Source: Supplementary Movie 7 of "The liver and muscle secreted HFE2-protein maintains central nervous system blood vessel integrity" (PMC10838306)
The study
The authors ask how proteins circulating in the blood affect the barrier between blood and central nervous system in mice. One is RGMa, which can bind the receptor Neogenin. They follow a fluorescent tracer injected into the bloodstream.

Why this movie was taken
To test the part played by endothelial Neogenin in the response to RGMa. In vivo multiphoton imaging through a cranial window over the parietal cortex of anaesthetised Neo ΔTie2-creERT2 mice, all given soluble RGMa. Left panel, TAM-: no tamoxifen, Neogenin intact. Right panel, TAM+: tamoxifen given earlier to delete Neogenin from endothelial cells. Green is the signal of 70 kDa Texas Red-dextran injected into a tail vein. Red marks vessel regions excluded from the measurement, so labelled vessels look orange. The blue circle is the region used for background compensation. Images are maximum projections of z-stacks. A red dot moves along a 0 to 40 min time bar. Scale bar 50 µm.

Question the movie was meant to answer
Where is the dextran signal over 40 min, and does it differ between the two panels?

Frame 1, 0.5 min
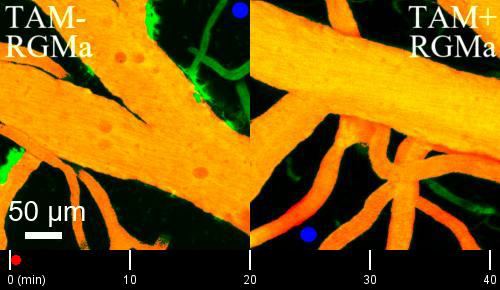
Blood vessels at and just beneath the cortical surface are carrying the dextran through both mice, and most of the surrounding tissue is still dark, so the tracer is largely confined to the blood. Fine streaks along the large vessels probably come from moving blood cells, which exclude dextran, so blood is likely flowing. Endothelial cells line these vessels. In healthy brain, their tight junctions and low vesicle traffic, supported by pericytes and astrocyte endfeet, keep 70 kDa dextran inside.

The experiment asks whether soluble RGMa changes this barrier by acting on endothelial Neogenin. In neurons, RGMa–Neogenin signalling activates RhoA and contracts the cytoskeleton; a similar pull on endothelial junctions is one possible route, but this movie cannot show it.

The two mice do not start identically. With Neogenin intact, bright, ragged patches already hug the walls of the large vessels. They may be early leakage into the perivascular space, dextran in perivascular macrophages, or vessel edges missed by the mask; growth over time would favour leakage. The smooth, thin tubes beyond the mask, in both mice, are most likely small vessels with dextran still inside. Where endothelial Neogenin was targeted for deletion, no comparable patches border the vessels, beyond a faint spot near a branch point.

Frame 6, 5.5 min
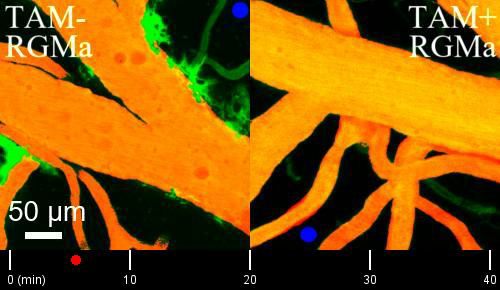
With endothelial Neogenin intact, dextran is accumulating outside the large vessels, which favours leakage over a fixed mask error. The wall-hugging patches thicken and push outward, new spots appear along a previously clean stretch of wall, and after about 3.5 min signal crosses a branch's root and advances some 30 µm through the angle beyond it. That path suggests escaped tracer follows the perivascular or subpial space. Beside the upper vessel, a fainter meshwork with dark, rounded gaps probably marks fluid flowing around cells that exclude dextran, although uptake by perivascular macrophages could add to the brightest patches.

Dextran inside these vessels dims by about 15% over the same minutes, so rising blood tracer cannot explain the gain outside. The leak is patchy, so the barrier is probably failing at particular sites; whether through opened junctions or vesicles is unresolved.

In the Neogenin-deleted mouse, one branch brightens inside to about one and a half to two times its starting level by 1.5 min, then partly fades while staying above that level. Its surroundings stay dark even while its blood carries more tracer, so the barrier is holding.

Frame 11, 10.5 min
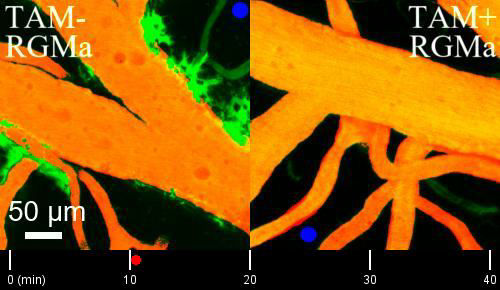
With endothelial Neogenin intact, dextran keeps leaving the blood and spreads mainly along vessel walls rather than through open tissue. The front in the branch angle reaches the next thin branch by about 7.5 min, then turns and follows that branch's wall, covering about 35 µm in five minutes and slowing sharply near the end. Its edge beside dark tissue is at first about as sharp as a vessel wall, which suggests that pial sheaths or astrocyte endfeet confine the tracer to a perivascular or subpial space. By 10.5 min parts of that edge have softened, so the confinement may be incomplete.

Beside the upper vessel, the meshwork fills and brightens against the wall while its rounded gaps stay dark, as expected if fluid is flowing around cells. Spiky extensions could be tracer along matrix fibres or macrophage processes. From about 7.5 min, new signal also appears across the small side vessel. Because tracer travels, bright patches may mark where it pools, not only where the barrier opened.

The Neogenin-deleted mouse shows no new signal outside its vessels.

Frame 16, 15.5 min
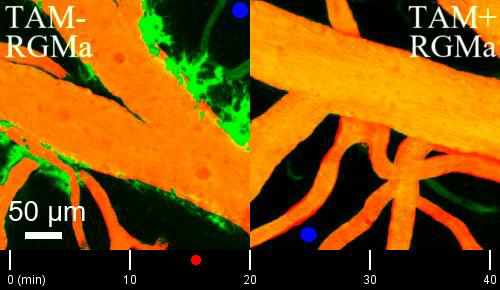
With endothelial Neogenin intact, escaped dextran opens a second path along the vessels. The signal seen earlier across the small side vessel now enters the previously dark cleft between that vessel and the large one. By 12.5 min it lines the cleft, and by 14.5 to 15.5 min it reaches the root of the next thin branch, about 50 µm away. This orderly advance suggests spread through a connected perivascular or subpial space, although fresh leakage along the cleft could add to it. The older front on the thin branch has nearly stalled, perhaps because a sheath blocks it or tracer drains elsewhere.

Farther along the large vessel, separate spots are joining into a thin fringe. Beside the upper vessel, the meshwork still grows, its bright area by over a tenth: one arm curls outward around a dark gap by about 12.5 min, and finer strands fill in beyond it. A small patch also appears over the wall late on; it may be tracer above the vessel in this projection or a mask-edge change.

The Neogenin-deleted mouse still shows no new signal outside its vessels.

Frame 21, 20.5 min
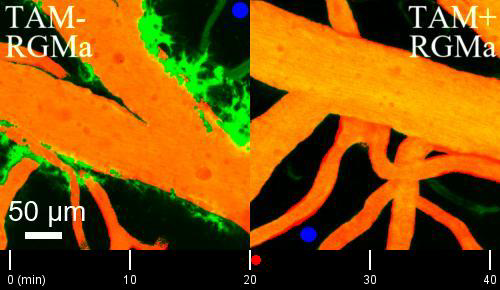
With endothelial Neogenin intact, escaped dextran is now redistributing around the vessels as well as accumulating. The small patch over the upper vessel's wall lengthens steadily into a strip of roughly 30 µm by 19.5 min, then pauses. Signal there rises by only about a quarter, as the exclusion mask withdraws, while the neighbouring vessel stays steady. Tracer is therefore probably creeping through the sheath over the vessel, or entering a perivascular macrophage, but the strip's crisp outline partly reflects the mask.

Below the large vessel, dextran fills more of the cleft and gathers at the thin branch's root, joining the wall's fringe. Meanwhile, the older signal in the neighbouring branch angle loses about half its bright area. Tracer may be draining from there into connected spaces, so local signal reflects the balance of leakage, inflow and clearance; slight tissue movement could contribute. Between the two large vessels, a patch becomes ring-like, perhaps outlining a cell that excludes dextran.

The Neogenin-deleted mouse still retains its tracer: the faint spot near the branch point does not grow.

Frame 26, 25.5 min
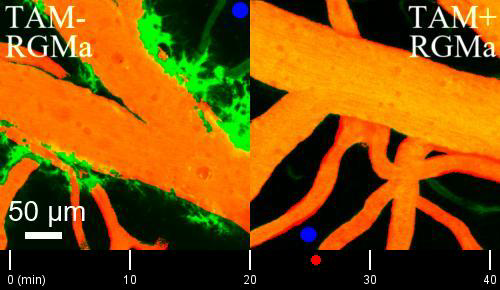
With endothelial Neogenin intact, escaped dextran is building a second mesh outside the large vessel, far from the first. The thin fringe on its distal wall broadens into a branching web, mostly by 23.5 min, with dark gaps between its strands. This resembles the older meshwork and suggests that tracer threads between cells and matrix fibres in the perivascular or subpial space, though macrophage processes could contribute. Upstream, signal gathers around the root of the thin branch, especially after 23.5 min, while the neighbouring branch angle stays thin and patchy, consistent with continued redistribution.

Between the two large vessels, the ring keeps its dark centre as tracer extends along the cleft and outlines further small gaps beside it, which supports fluid passing around cells that exclude dextran. A dark disc over the large vessel, too stationary for a flowing blood cell, gains bright specks late on; it may be a cell on the wall being outlined by tracer or taking it up.

The Neogenin-deleted mouse still shows no spread outside its vessels.

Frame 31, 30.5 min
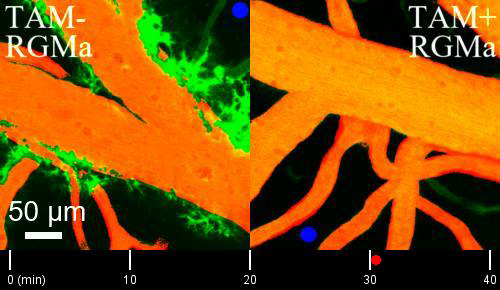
With endothelial Neogenin intact, escaped dextran is still spreading: the bright area outside the vessels grows by about 13% in these five minutes, as fast as in the previous five. The web beyond the large vessel's distal wall enlarges by roughly half and opens into clearer branches, and signal thickens around the thin branch's root. From about 28.5 min a new bright edge also advances along the upper vessel's wall facing the cleft between the two large vessels, so tracer is reaching, or leaking from, another stretch of wall. The older mesh on the upper vessel's opposite side grows less and keeps its rounded gaps; leakage and clearance may be nearing balance there, or its brightest patches may be saturated.

The strip over the upper vessel keeps its length of about 30 µm. The specks at the dark disc's edge brighten again at 29.5 to 30.5 min, so tracer may still be outlining a cell there or entering it.

The Neogenin-deleted mouse still keeps dextran in its vessels; the faint, curved signal between branches stays fixed, as expected for a deeper small vessel rather than a growing leak.

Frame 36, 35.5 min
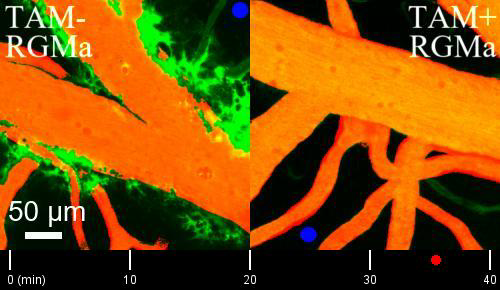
With endothelial Neogenin intact, the main growth has moved to a different stretch of wall. Along the upper vessel's side facing the cleft between the two large vessels, the bright band grows by about two thirds, and a small patch enlarges over the same vessel farther along. Signal on the large vessel's wall near the thin branch's root also widens. This may be fresh leakage there or tracer arriving through connected perivascular spaces. The older mesh keeps its reach and the distal web begins to dim after about 33.5 min, so the total area outside the vessels grows only about 5%. Leakage and clearance may be near balance overall while tracer still moves between sites, though saturated patches could hide continued gain.

Over the vessel wall beside the brightest patch, a small focus brightens from about 31.5 min and levels off by 34.5 min. Tracer is probably creeping around the wall above or below the lumen, or being taken up by a perivascular cell. Because it overlaps the excluded vessel area, measurement outside the mask would miss it. A small ring on the upper vessel also sharpens, perhaps tracer outlining a wall-associated cell.

The Neogenin-deleted mouse still retains its dextran at 35.5 min, consistent with RGMa needing endothelial Neogenin to open the barrier, although this is one field per condition.

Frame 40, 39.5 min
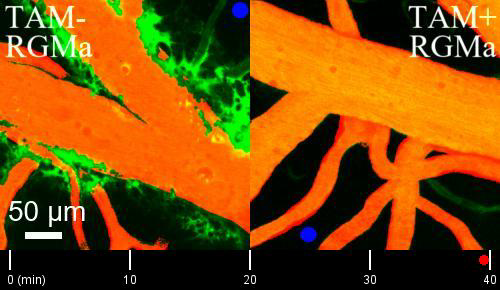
With endothelial Neogenin intact, escaped dextran ends the movie redistributing: some places lose signal while others still gain it. The mesh beside the upper vessel loses about an eighth of its bright area, mostly in the last two minutes, and the distal web about a third. Meanwhile signal broadens along both the cleft between the two large vessels and the large vessel's wall near the thin branch's root. Local clearance or draining through connected spaces could explain this, though a small shift in focus could contribute. On the upper vessel's wall, the focus beside the brightest patch becomes ring-like by about 37.5 min and specks gather upstream, probably tracer outlining wall-associated cells or being taken up by perivascular cells.

The Neogenin-deleted mouse ends with no visible leak, and its faint, curved small vessel still has clean edges. Its large vessels retain about three quarters of their starting signal, so a lack of circulating tracer is unlikely to explain the dark tissue.

Over 40 minutes, the contrast supports RGMa opening the barrier through endothelial Neogenin. However, patches bordered the intact mouse's vessels from the start, each condition is one field, and neither panel shows vessels without RGMa. The movie also cannot tell whether dextran crossed through opened junctions or in vesicles.

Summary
Endothelial cells normally keep 70 kDa dextran in cortical vessels by joining tightly and limiting vesicle traffic. With endothelial Neogenin intact, ragged patches already bordered the large vessels at 0.5 min. By 5.5 to 10.5 min, dextran had spread through a branch angle and formed a mesh with dark gaps, probably fluid around cells. By 20.5 min it lined the clefts and branch roots, and by 30.5 min a second mesh lay beyond the distal wall. The tracer hugged vessel walls, so it probably followed perivascular or subpial spaces.

The area of bright dextran outside vessels grew nearly fourfold, fastest from 5.5 to 10.5 min and at a roughly steady rate until 30.5 min, then levelled off and fell slightly at the end. That plateau hid movement between sites: after 30.5 min signal still broadened along the cleft between the two large vessels and near the thin branch's root, while the distal web and finally the first mesh dimmed. Over the same 40 minutes dextran inside the large vessels fell by about a third, so rising blood tracer cannot explain the gain. The Neogenin-deleted mouse kept its dextran inside vessels throughout, with dark surroundings and clean walls.

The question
Dextran occupies the vessels in both mice, but accumulates visibly outside them only where endothelial Neogenin is intact. Comparing 0.5, 10.5, 20.5 and 30.5 min shows that accumulation; the Neogenin-deleted mouse has no growing signal beside its vessels through 39.5 min, although its vessels retain about three quarters of their starting signal. The movie therefore answers the location question, and the difference between these two fields, clearly.

It answers only partly whether RGMa needs endothelial Neogenin. The result fits that idea, but patches were present at the start with Neogenin intact, each condition is one field, vessels differ, and there is no RGMa-free or tamoxifen-only control here. In the paper's Movie 6, another RGMa-treated field also starts with wall patches and leaks, whereas the field given RGMa with Hfe2 does not; Movie 4's Hfe2fl/fl field also stays dark. Imaging and tracer alone therefore need not cause such leakage. Deletion itself is not shown.

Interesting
1. Leakage gathers around large surface vessels, while the thin vessels beyond the mask stay smooth. Venous endothelium may be more responsive, or pial spaces may simply pool tracer. Confidence is low, because vessel type is unknown. Test by identifying arterioles and venules by flow direction and smooth-muscle labelling, then mapping Neogenin and the first leak sites.

2. Dextran forms branching meshes with rounded gaps, and brightness falls in places. This could be fluid moving between cells, or macrophages taking up tracer. Similar meshes form in the leaking fields of Movies 4 and 6, so they probably reflect the space tracer enters rather than Neogenin itself. Confinement near vessels is well supported; the cell identities are not. Test with labelled perivascular macrophages, astrocyte endfeet and single z-planes.

3. RGMa may reach endothelial junctions by more than one route. In cultured human brain endothelium, raising RGMa opened the barrier to 70 kDa dextran and lowered ZO-1 and claudin-5 through BMP receptor and YAP signalling (PMC9159795). That was over days; here leakage develops within minutes, so a faster step is plausible, but the time of RGMa dosing is not shown. A stationary dark disc over the leaking vessel is weak evidence for a stuck leukocyte, because discs also sit on the non-leaking vessels given RGMa with Hfe2. Test with timed RGMa dosing, junction and vesicle imaging, and BMP-receptor blockade.

